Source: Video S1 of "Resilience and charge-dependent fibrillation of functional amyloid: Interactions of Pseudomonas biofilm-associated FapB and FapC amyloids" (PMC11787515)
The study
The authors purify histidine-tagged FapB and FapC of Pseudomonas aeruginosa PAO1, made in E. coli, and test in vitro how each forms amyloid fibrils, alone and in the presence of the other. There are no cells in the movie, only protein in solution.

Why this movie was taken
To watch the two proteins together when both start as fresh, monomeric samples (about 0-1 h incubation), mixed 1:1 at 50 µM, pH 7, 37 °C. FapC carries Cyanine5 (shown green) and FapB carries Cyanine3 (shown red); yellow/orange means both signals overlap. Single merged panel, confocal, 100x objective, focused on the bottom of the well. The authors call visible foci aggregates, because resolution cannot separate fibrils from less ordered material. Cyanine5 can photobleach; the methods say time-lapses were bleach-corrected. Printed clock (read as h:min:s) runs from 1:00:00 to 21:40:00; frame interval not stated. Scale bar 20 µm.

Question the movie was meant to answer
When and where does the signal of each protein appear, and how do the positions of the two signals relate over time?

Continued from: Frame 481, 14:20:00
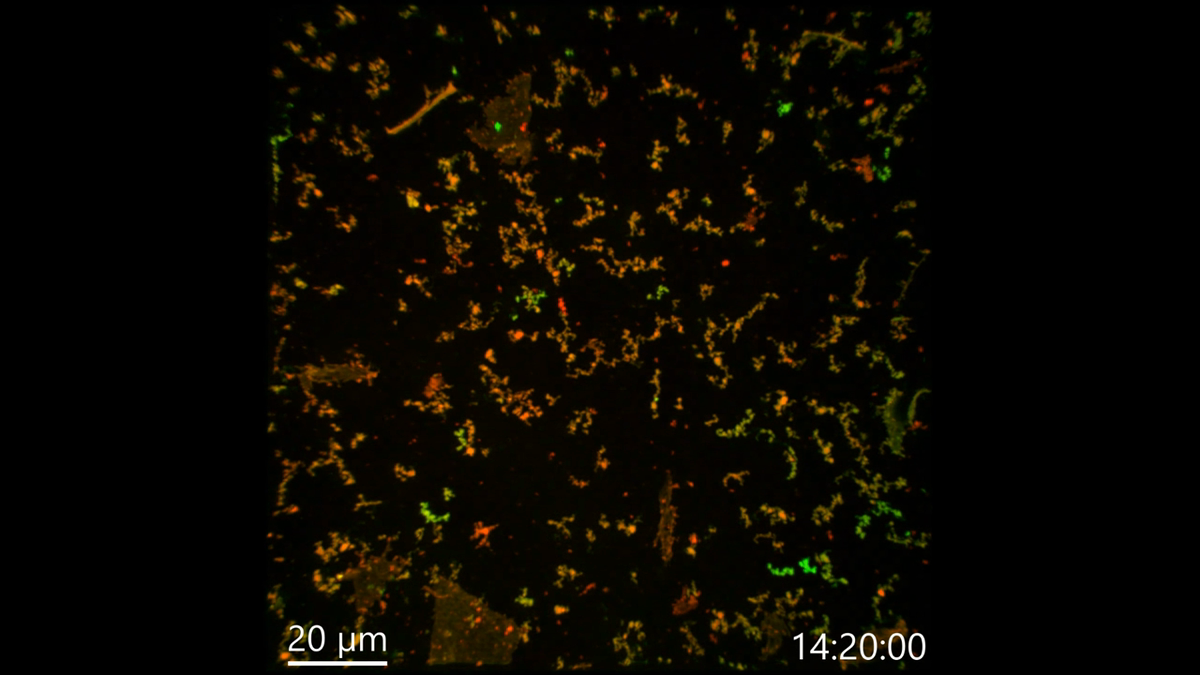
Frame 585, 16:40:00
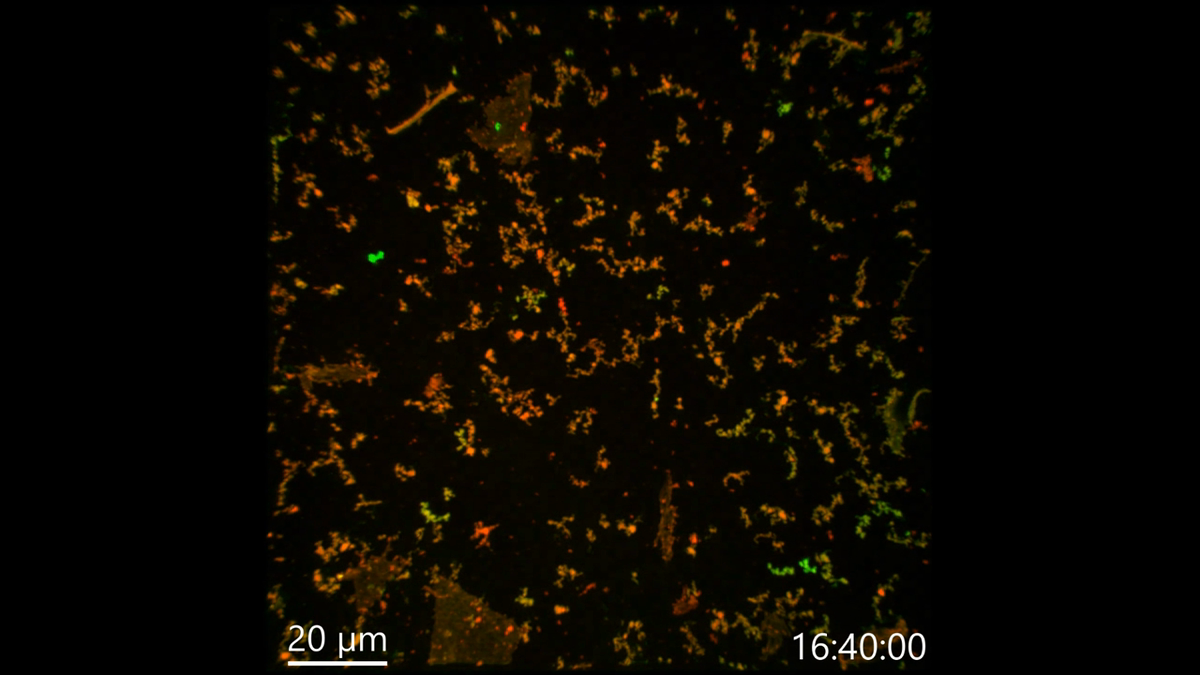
FapC still reaches the surface occasionally, so its floating stock is nearly, but not fully, exhausted. One compact FapC mass, about 3 µm across, appears by 14:40 on bare surface between the left edge and the central chains, touching no FapB focus. It shifts slightly by 15:00, then holds its shape and size, so it most likely arrived preformed and stuck; growth from a fixed seed would have had to start and stop within about 20 minutes. Like the clump on the upper sheet, it arrives with no obvious FapB, although FapB has been present throughout.

The rest of the network neither grows nor detaches. The clump on the upper sheet dims in FapC with little FapB gain above the sheet beneath it. Later-settled masses near the central and right-hand chains also dim in FapC but clearly gain FapB signal; those toward the right gain by about a third or more. Fading alone could not brighten FapB, so either FapB is binding there, or Cyanine5 loss is unmasking or mimicking it. The oldest chains and rod, already mixed, change little, and separate FapB foci stay static, so no new FapB structure is detectable.

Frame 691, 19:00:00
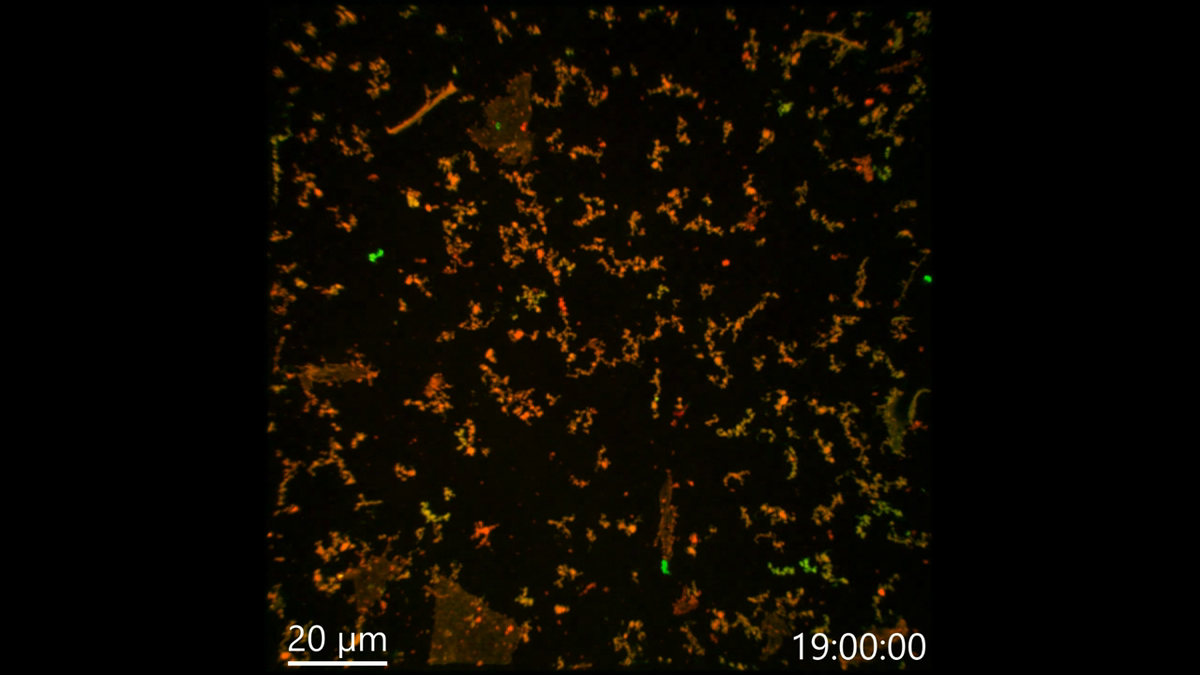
FapC aggregates are now caught before they stick, direct evidence that they move free of the surface and are delivered whole. A compact, strongly FapC-labelled clump, about 2 µm across, lies on bare surface near the left-hand branched cluster at 17:20, below the central chain at 17:40, back near the left cluster at 18:00, in open space at 18:20 and beside the large lower sheet at 18:40. By 19:00 one sits against the lower end of the narrow sheet. This is probably a single loose aggregate moving roughly 20-45 µm between images, though several visiting in turn would look the same. Another small clump appears at the right edge by 17:20 and stays, so attachment is selective or chancy. None carries obvious FapB, even after 17 h or more in the mixture. By contrast, the isolated clump that settled on the left by 14:40 is now gaining FapB signal and losing FapC while it sits in place, so the shift begins only after landing.

FapB changes once: between 18:40 and 19:00 a small, faint, FapB-rich piece appears beneath a mixed clump beside the thin vertical chain. It may have landed there, or the clump may have rearranged; local FapB growth is less likely. The settled network otherwise holds.

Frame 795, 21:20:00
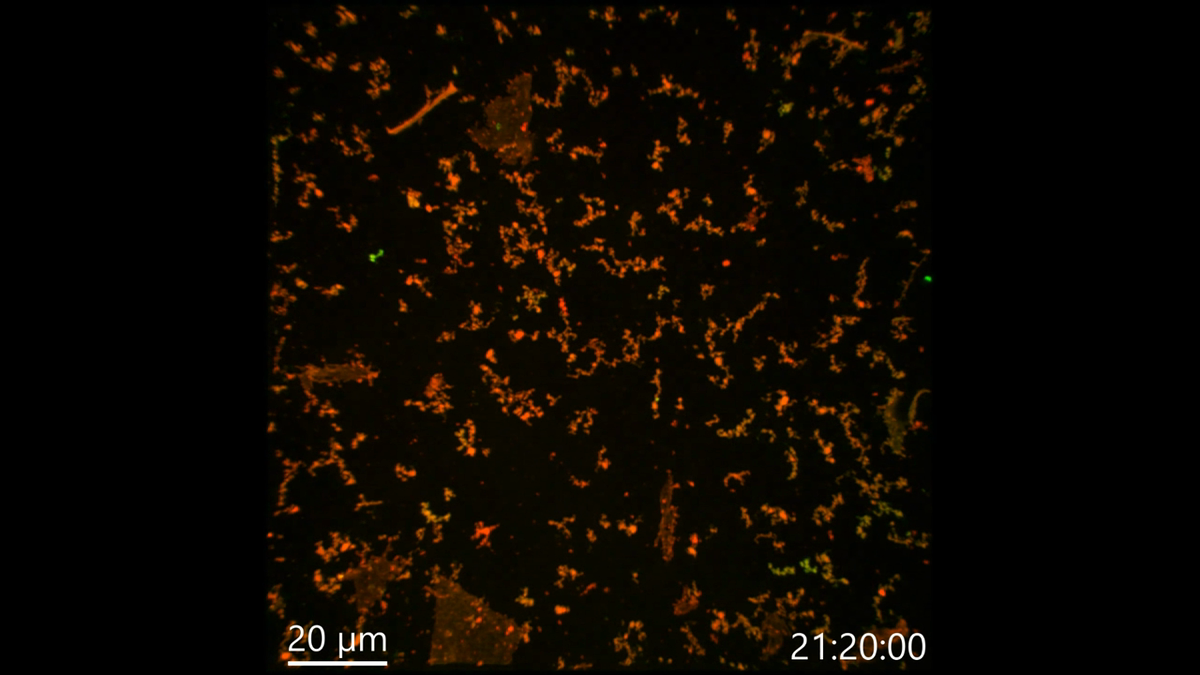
Assembly on the well bottom has effectively stopped, and what still moves is loose aggregate that touches the surface without sticking. The FapC clump resting against the narrow sheet at 19:00 is gone by 19:20, and a smaller FapC particle appears near the upper-right clump only at 20:00. The FapB-rich piece also vanishes by 19:20, leaving the clump and small foci where they were, so it was most likely a visitor rather than lasting local FapB growth. At least some FapB-rich aggregate is therefore probably mobile too.

No lasting FapC cluster joins the network. Later-settled FapC masses dim in FapC and gain FapB signal without changing shape: on the isolated left-hand clump FapC falls by about a third while FapB rises by about a half, and those toward the lower right follow more gently. A clump that reached the surface nearly free of FapB signal after more than 13 h in the mixture thus repeats the course of the oldest chains. Over the whole movie, FapC aggregated visibly first and FapB foci never marked where FapC appeared. FapB signal does overlap the older FapC, but when FapB joined, or whether dye change supplies much of that signal, remains uncertain, and invisible FapB nuclei cannot be excluded.

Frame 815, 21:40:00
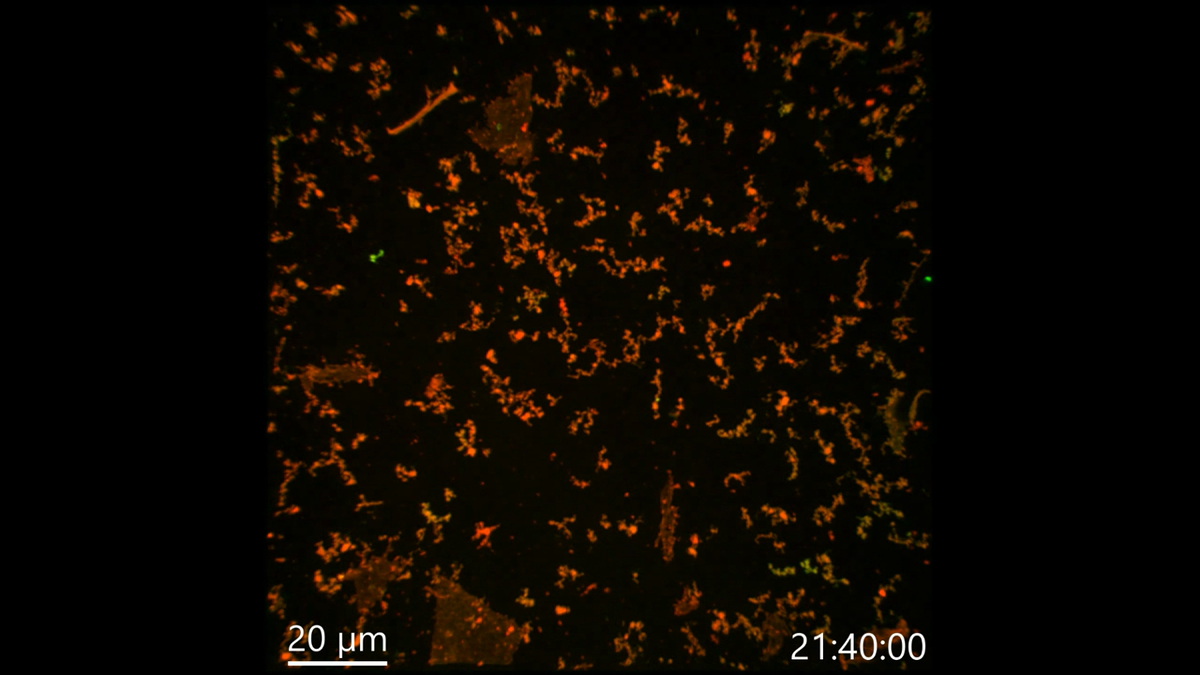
The mixture has settled into a stable, surface-bound state. Over these 20 minutes no established FapC or FapB structure visibly grows or detaches. The one change is a faint, mixed speck, somewhat richer in FapB, beneath the mixed clump by the foot of the thin vertical chain. It lies where a FapB-rich piece rested briefly at 19:00, so another passing visitor is likelier than renewed assembly. This is a plateau at the well bottom; aggregation in solution could continue unseen.

The isolated FapC clump that landed on the left by 14:40 now carries clear mixed signal after seven hours, whereas the right-edge particle, after more than four, is still mostly FapC. Settled FapC therefore shifts toward FapB wherever it has lain long enough, more slowly near the edge. Either FapB binds slowly after landing, or light on each settled piece bleaches Cyanine5 and reveals FapB already present, or makes a product that mimics it. The movie cannot separate these. Separate FapB foci keep their places, so it ends with FapC visibly leading and no sign that visible FapB foci seeded it.

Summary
FapC and FapB are Pseudomonas amyloid subunits; in cells FapB is thought to nucleate FapC. Here, mixed as fresh monomers without cells, FapC visibly dominated early assembly. By 1:00 it already formed branched chains, rods and sheets on the well bottom, while FapB showed only sparse foci, some with mixed signal. FapC cover rose most between 1:00 and 2:00 (about 235 µm² added), then in uneven bursts at 5:20 and 7:00-7:20. New clusters appeared whole, some pivoted after landing, and a few touched down and left, suggesting assembly in solution, settling and sticking. Arrivals became rare after about 8:40.

From about 5:40, older FapC structures gained FapB signal without changing outline, and by about 10:40 it exceeded FapC on half of them. Over the same hours their FapC signal fell to about 30% of its 5:00 level. Every later-landing cluster began nearly free of FapB signal and then repeated this exchange, even one that arrived at 14:40. Separate FapB foci kept their place and size while brightening about 1.3-2.2 fold. The rise in FapB signal is real, but its coupling to FapC fading makes light-driven dye change a leading explanation beside FapB binding. By 21:40 the network had reached a plateau.

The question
Partly answered. FapC is by far the more abundant visible aggregate at 1:00, but sparse FapB foci are already there, so the movie misses both onsets. New FapC nearly always appears away from visible FapB foci (1:00 to 2:00; the isolated clump at 14:40), so these foci do not mark its origins. FapB signal later appears along pre-existing FapC: patchily at 5:40, broadly at 9:40, and strongly at 16:40 and 21:40. The order of the signals is therefore clear: FapC first, then overlap on the same structures. The order of the proteins is not. If bleaching Cyanine5 relieves energy transfer, FapB was already within the FapC; if it leaves a Cyanine3-like product, part of the overlap needs no FapB at all. Both effects are known sources of error (PMC2571114; for some other far-red dyes, PMC11543600). FapB nuclei below detection remain possible.

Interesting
1. FapC clusters arrive whole, and what was probably one loose clump visits six sites between 17:20 and 19:00 before leaving by 19:20. Landed clumps pivot at 9:00-9:40 and 10:20-11:00. Sticking between aggregates may build the network. Fairly sure; faster z-stacks through the solution, or removing suspended aggregates midway, would test it.

2. The exchange seems to track the number of images a cluster has been through more than incubation time. FapC that landed by 2:00 and the clump that landed at 14:40 reach the same low FapB signal six images later, after about 4 h and 2 h respectively. Aggregates that floated with FapB for hours would be expected to land already coated. Pieces near the right edge lag in both signals, as uneven light would cause. Pattern fairly sure, cause unsure; image unexposed fields at the end, FapC-Cyanine5 alone, and swapped dyes.

3. The star-shaped clump already carries extra FapB signal at 1:00 and becomes FapB-dominated by about 7:40, ahead of its neighbours. Some aggregates may incorporate more FapB from the start. Moderately sure of the difference, unsure of the cause; separate-channel quantification and immunogold electron microscopy could test it.

